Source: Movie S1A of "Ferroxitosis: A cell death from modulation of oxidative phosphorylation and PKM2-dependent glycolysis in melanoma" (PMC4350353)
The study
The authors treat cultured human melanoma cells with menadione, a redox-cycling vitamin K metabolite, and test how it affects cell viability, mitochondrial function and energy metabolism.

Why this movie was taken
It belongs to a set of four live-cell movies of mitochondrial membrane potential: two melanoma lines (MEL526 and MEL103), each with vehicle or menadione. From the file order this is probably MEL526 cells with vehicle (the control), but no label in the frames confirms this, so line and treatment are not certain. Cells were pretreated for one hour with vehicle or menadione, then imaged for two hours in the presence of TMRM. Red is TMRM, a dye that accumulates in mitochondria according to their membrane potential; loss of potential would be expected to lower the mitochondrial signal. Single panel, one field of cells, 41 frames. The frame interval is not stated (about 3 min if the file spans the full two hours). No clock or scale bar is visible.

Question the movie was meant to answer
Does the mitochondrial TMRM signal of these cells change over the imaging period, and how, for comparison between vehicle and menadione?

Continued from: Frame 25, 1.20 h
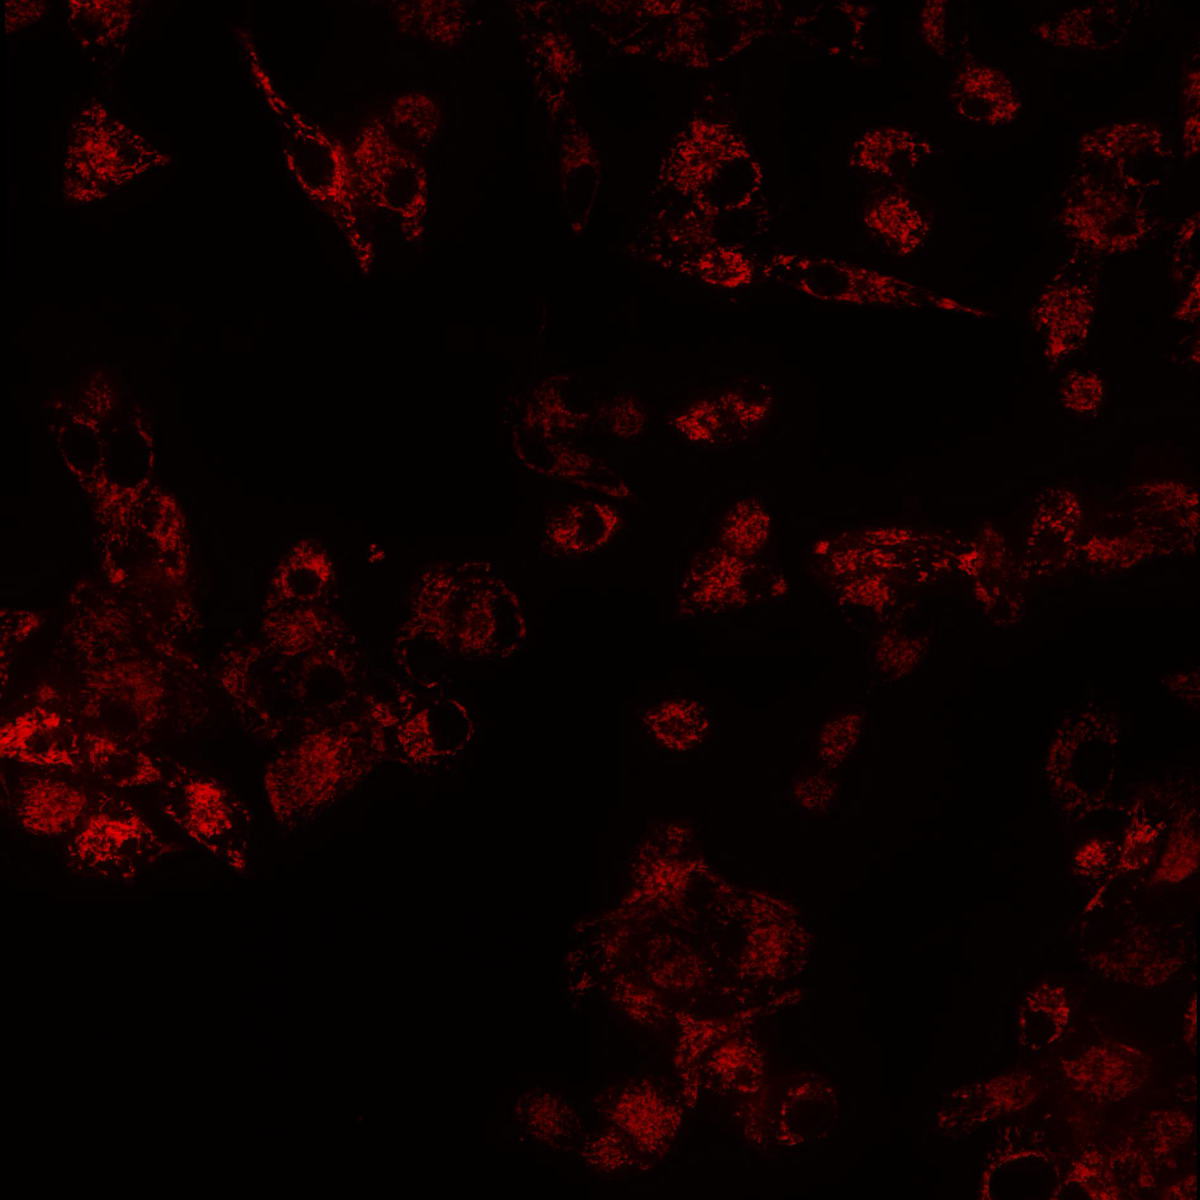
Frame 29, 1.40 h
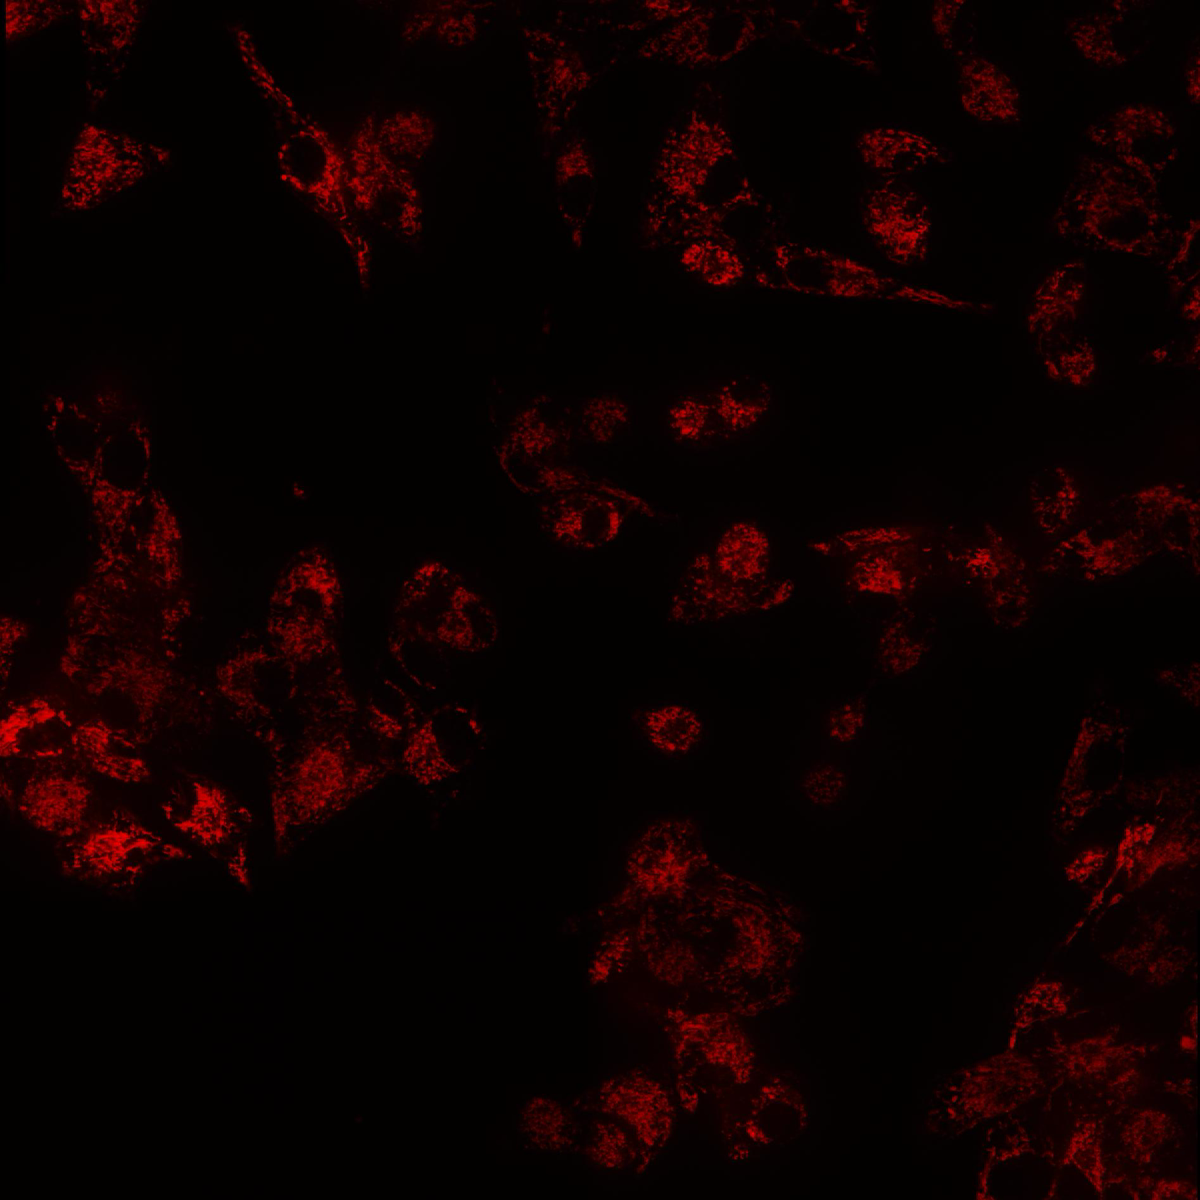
The mitochondria still hold their potential at 1.40 h: TMRM stays in threads and grains around dark nuclei, with no shared loss into the cytoplasm. Total signal rises by only about 3% and unevenly, so dye uptake and release are probably near balance, though a small change in potential could go unnoticed.

Meanwhile, the cells keep extending and pulling in processes, carrying polarized mitochondria with them. In the left cluster, the tapered cell gathers most of its mitochondria in the body, leaving a small group in its tail, while the neighbour nearer the field's edge extends a mitochondria-containing process along the free edge. The broad cell across the gap draws out a pointed corner. Near the opposite side of the field, a narrow cell's mitochondria stretch into a longer process, as expected of microtubule-based transport.

The small paired cells below the field's centre shrink and dim as others keep their signal; a height change is likely, but local depolarization cannot be excluded.

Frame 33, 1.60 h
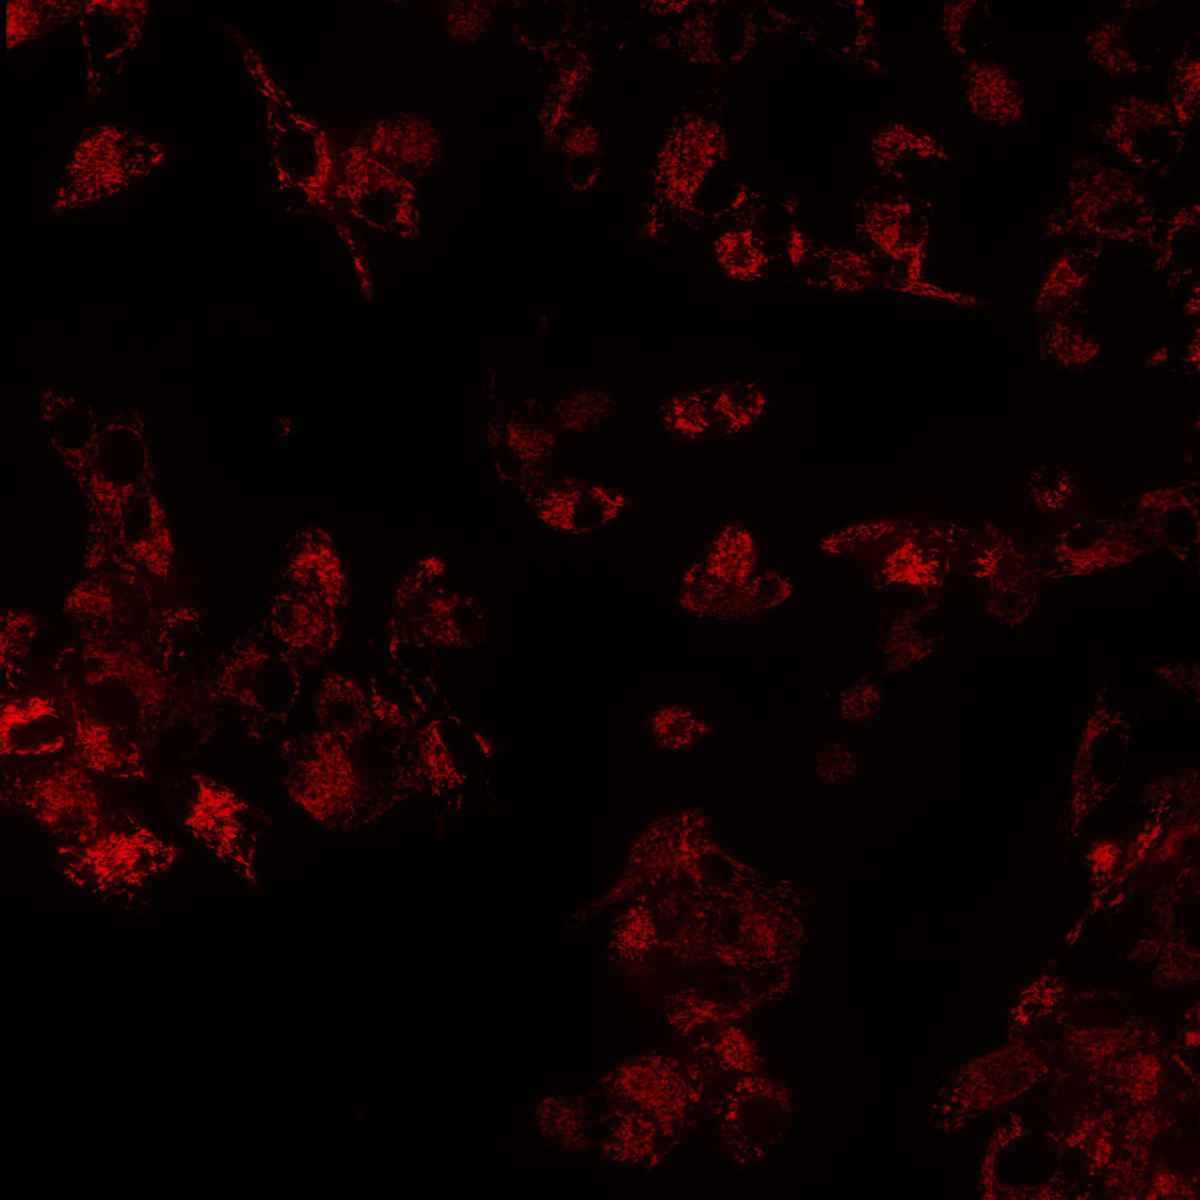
The mitochondria stay polarized, with TMRM still in grains and threads around dark nuclei and no shared loss, while the cells rapidly remodel their processes. In the upper part of the field, the lower cell of a stacked pair appears to send a mitochondria-filled strand toward the long cell beneath it. The strand meets that cell's tapered process by 1.55 h and thickens by 1.60 h, while the long cell's mitochondria separate into clumps. Contact or overlap is likely; TMRM cannot show whether the cytoplasm is continuous.

Elsewhere, a thin process lying over the small spindle cell near the field's centre, probably belonging to the wavy cell above it, disappears between 1.50 and 1.60 h. The left cluster's broad cell rounds off its pointed corner between 1.50 and 1.55 h, probably as actomyosin pulls the edge in. Because it keeps bright mitochondria, this retraction does not require depolarization. The tapered cell's tail, by contrast, keeps its length: mitochondria fill the gap in it, so the tail group rejoins the body by redistribution rather than by retraction. The small dim pair also keeps its signal, which weakens the case for progressive depolarization there.

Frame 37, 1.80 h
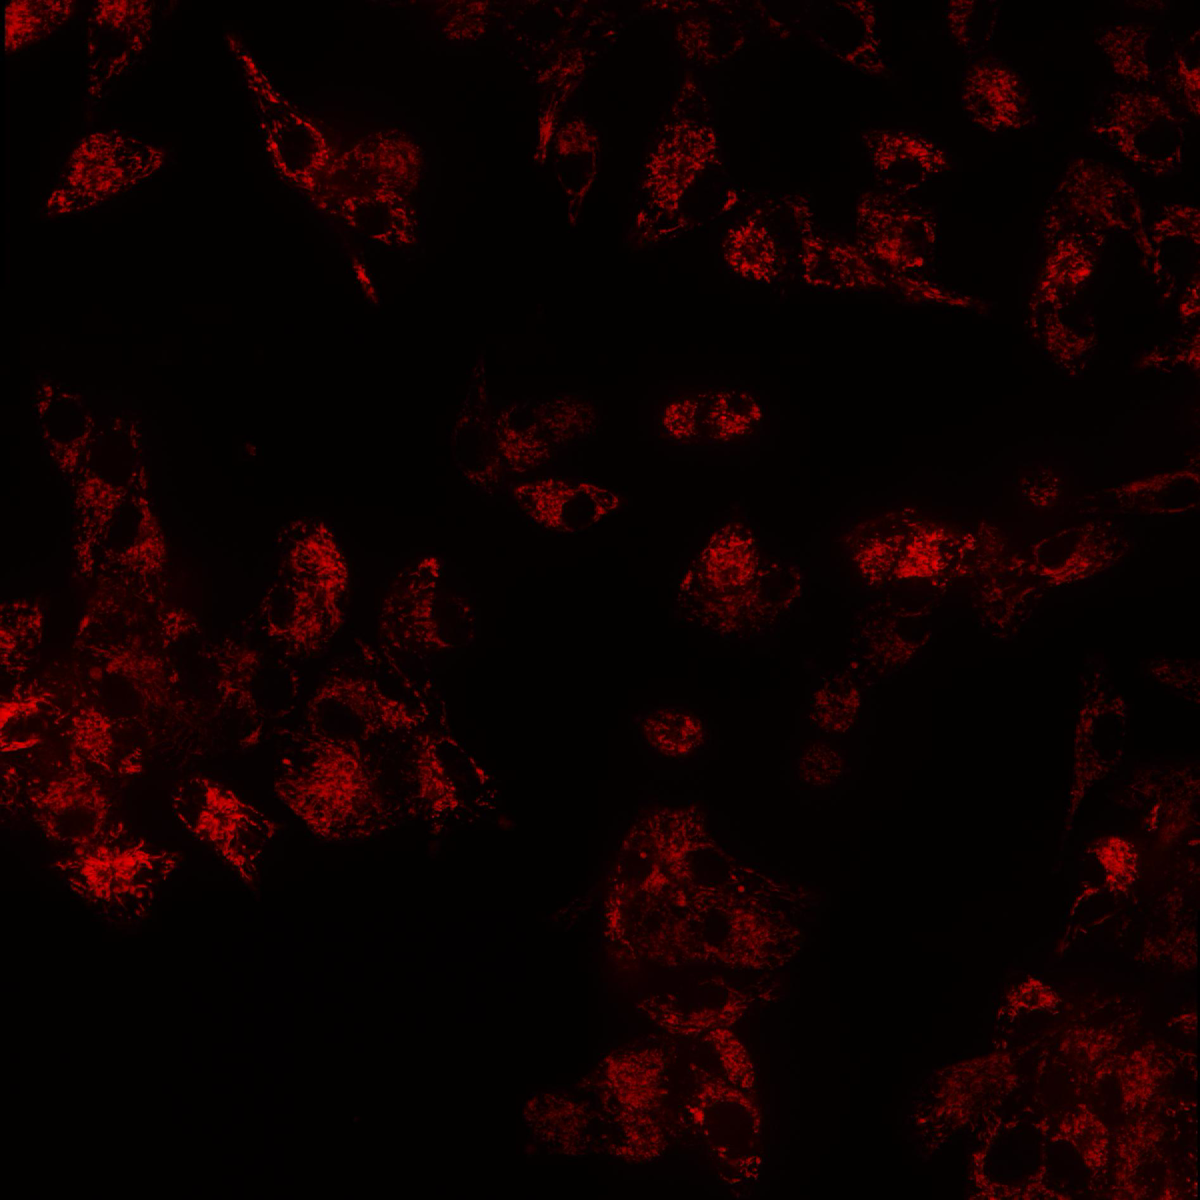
The mitochondria stay polarized at 1.80 h, with TMRM in threads and grains and no shared loss, while the cells respread and redistribute them. In the left cluster, the tapered cell widens and threads move out from its dense centre toward its edges; its neighbour's mitochondria form a radiating fan. Both patterns fit transport along microtubules, though TMRM does not show the tracks.

In the upper part of the field, the cell that sent out the strand closes on the long cell. The strand is no longer distinct because the two cells' mitochondria now abut or overlap, and the long cell's clumps join into a compact band between its neighbours. The contact therefore lasts, though fusion cannot be inferred. Nearby, a small rounded cell draws out into a tapered process. In the elongated cell at upper left, mitochondria remain bright at the process tip while the stretch behind it empties, by transport or by leaving the focal plane.

The upper cell of the small dim pair broadens and keeps its signal, further weakening the case for progressive depolarization there.

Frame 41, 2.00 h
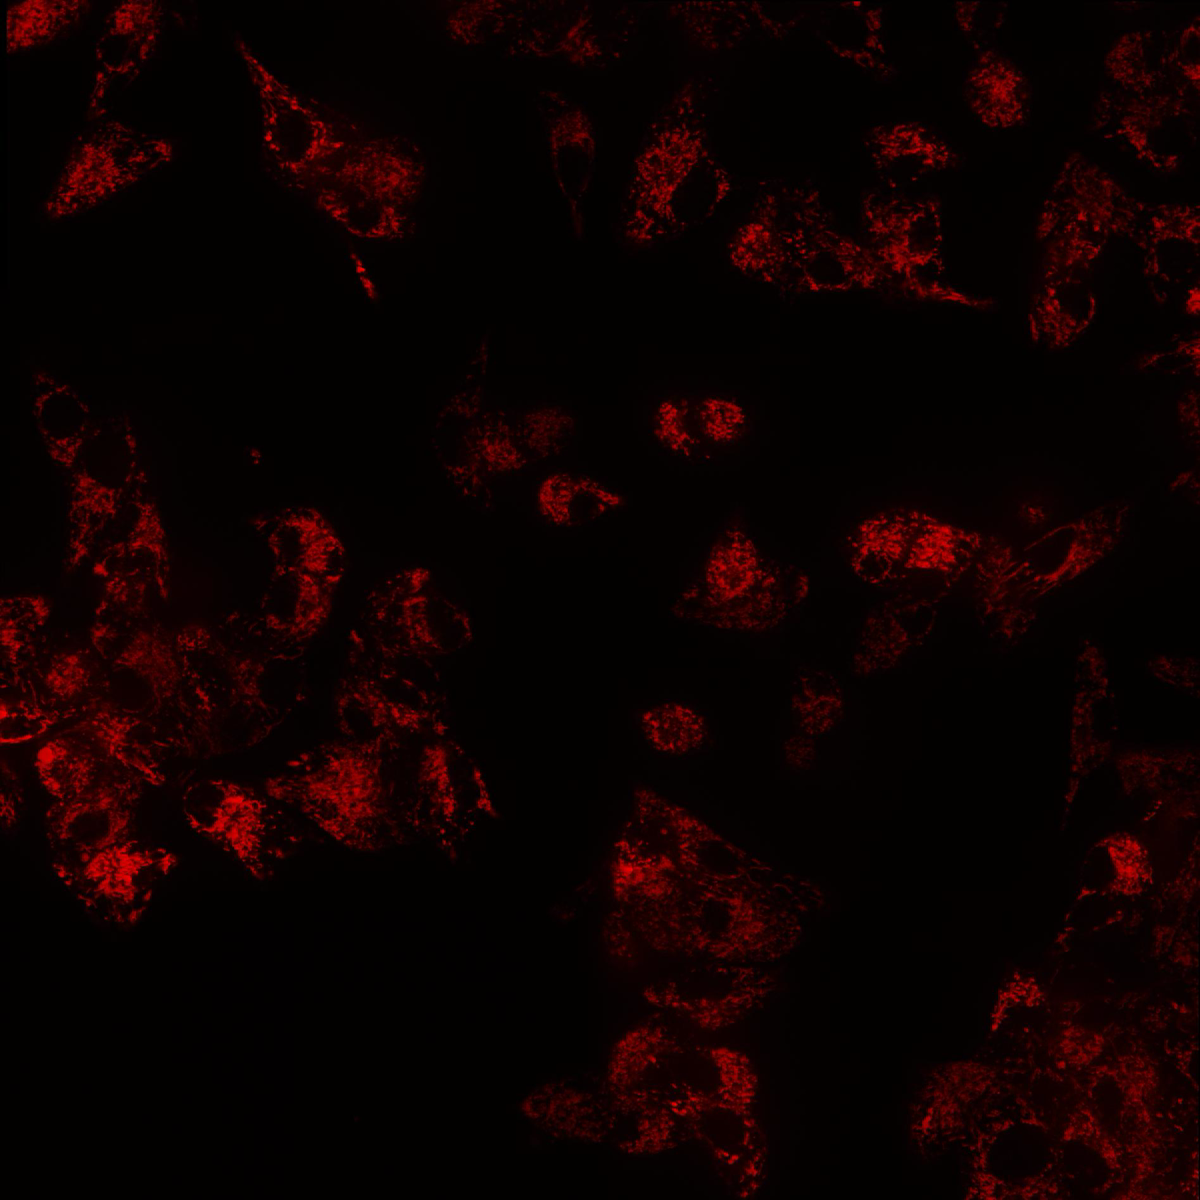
The mitochondria end the two hours still polarized: TMRM remains in threads and grains around dark nuclei, with no shared loss into the cytoplasm, and total signal is almost level over these last minutes. In the left cluster, the tapered cell gathers mitochondria densely beside its nucleus, which comes into clear view, while the broad cell across the gap draws a point toward it. A compact bright mass forms next to the original ring-shaped bright cell, near the field's edge, by about 1.90 h and persists, probably by crowding or entry into focus rather than by sudden hyperpolarization.

Near the field's centre, the small spindle-shaped cell pulls in one end by 1.95 h yet stays bright, again separating retraction from depolarization. The lower cell of the dim pair shrinks to about half its area in the plane while its remaining grains dim only slightly. That fits a cell slipping out of focus or under its neighbour better than depolarization, which cannot be excluded.

This sustained polarization fits a vehicle control but does not identify one: treatment began an hour before imaging, so an earlier drop would be missed without the matched movie.

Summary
These melanoma cells keep a voltage across their inner mitochondrial membranes. Respiratory proton pumping normally builds it, ATP synthase and leaks draw it down, and TMRM accumulates in the negative matrix. At 0.00 h the mitochondria already concentrate dye as threads and grains around dark nuclei. Signal steps up at 0.25 h, and many thin margins vanish together by 0.30 h. The companion movies step up at about the same time, and the one from probably the same line also compacts, so refocusing or a disturbance of the whole session is likely. TMRM then rises steeply to about 1.20 h and more slowly to 2.00 h, ending near three times its starting level. This slowing rise most simply reflects continued dye loading. No widespread release of dye into the cytoplasm appears.

Meanwhile the cells extend, retract and respread, and their mitochondria redistribute with them, as known cytoskeletal transport would allow. Rounded cells broaden from 0.75 h. In the left cluster, the cell beside the original brightest one tapers by 1.20 h, its tail mitochondria rejoin its body by 1.60 h, and it widens by 1.80 h. In the upper field, one cell reaches a long cell by 1.55 h and stays against it to the end.

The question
The mitochondrial TMRM signal rises and then levels off; it does not collapse. The frames at 0.00, 0.50 and 1.20 h show the increase, and those at 1.60 and 2.00 h show its persistence in discrete mitochondria. The movie argues clearly against widespread, sustained depolarization during imaging. It cannot show that potential increased, because dye loading, focus shifts and changing cell height also alter the signal, and small changes could go unnoticed. The three companion movies also rise, by about 1.5 to 2.5 times, and keep dye in discrete mitochondria. By file order two of them are menadione-treated, and the one for this line rises about 2.5-fold, so neither treatment shows a collapse. Starting levels differ between fields, the pretreatment hour is unseen and treatment is not labelled in the frames, so a modest menadione effect could still be missed.

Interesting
1. Cells retract while their mitochondria stay bright, as when the left cluster's broad cell rounds off its corner by 1.55 h. Shape change probably does not require depolarization; I am fairly confident. Imaging TMRM with a membrane marker in z-stacks, with and without a myosin inhibitor, would test this.

2. The elongated cell at upper left keeps polarized mitochondria at its process tip, separated by a dark stretch from 1.80 h and still so at 2.00 h. They might supply ATP locally or be stranded by retraction. The gap is clear, but its cause is uncertain, since the process may leave focus. A membrane marker and z-stacks would show continuity; tracking mitochondria with microtubules perturbed would test transport.

3. Single cells fade while their neighbours stay bright, and some return. A small rounded cell blurs out by 0.20 h, and a brightly stained cell sharpens from its glow by 0.70 h; the wedge-shaped cell at the left cluster's tip fades by 1.00 h, and grains reappear there at 1.20 h. Most such fading is therefore probably movement out of the plane. The lower cell of the small dim pair dims and shrinks without returning, so local depolarization there remains possible. Z-stacks with a potential-independent mitochondrial marker, followed by an uncoupler, would separate these.

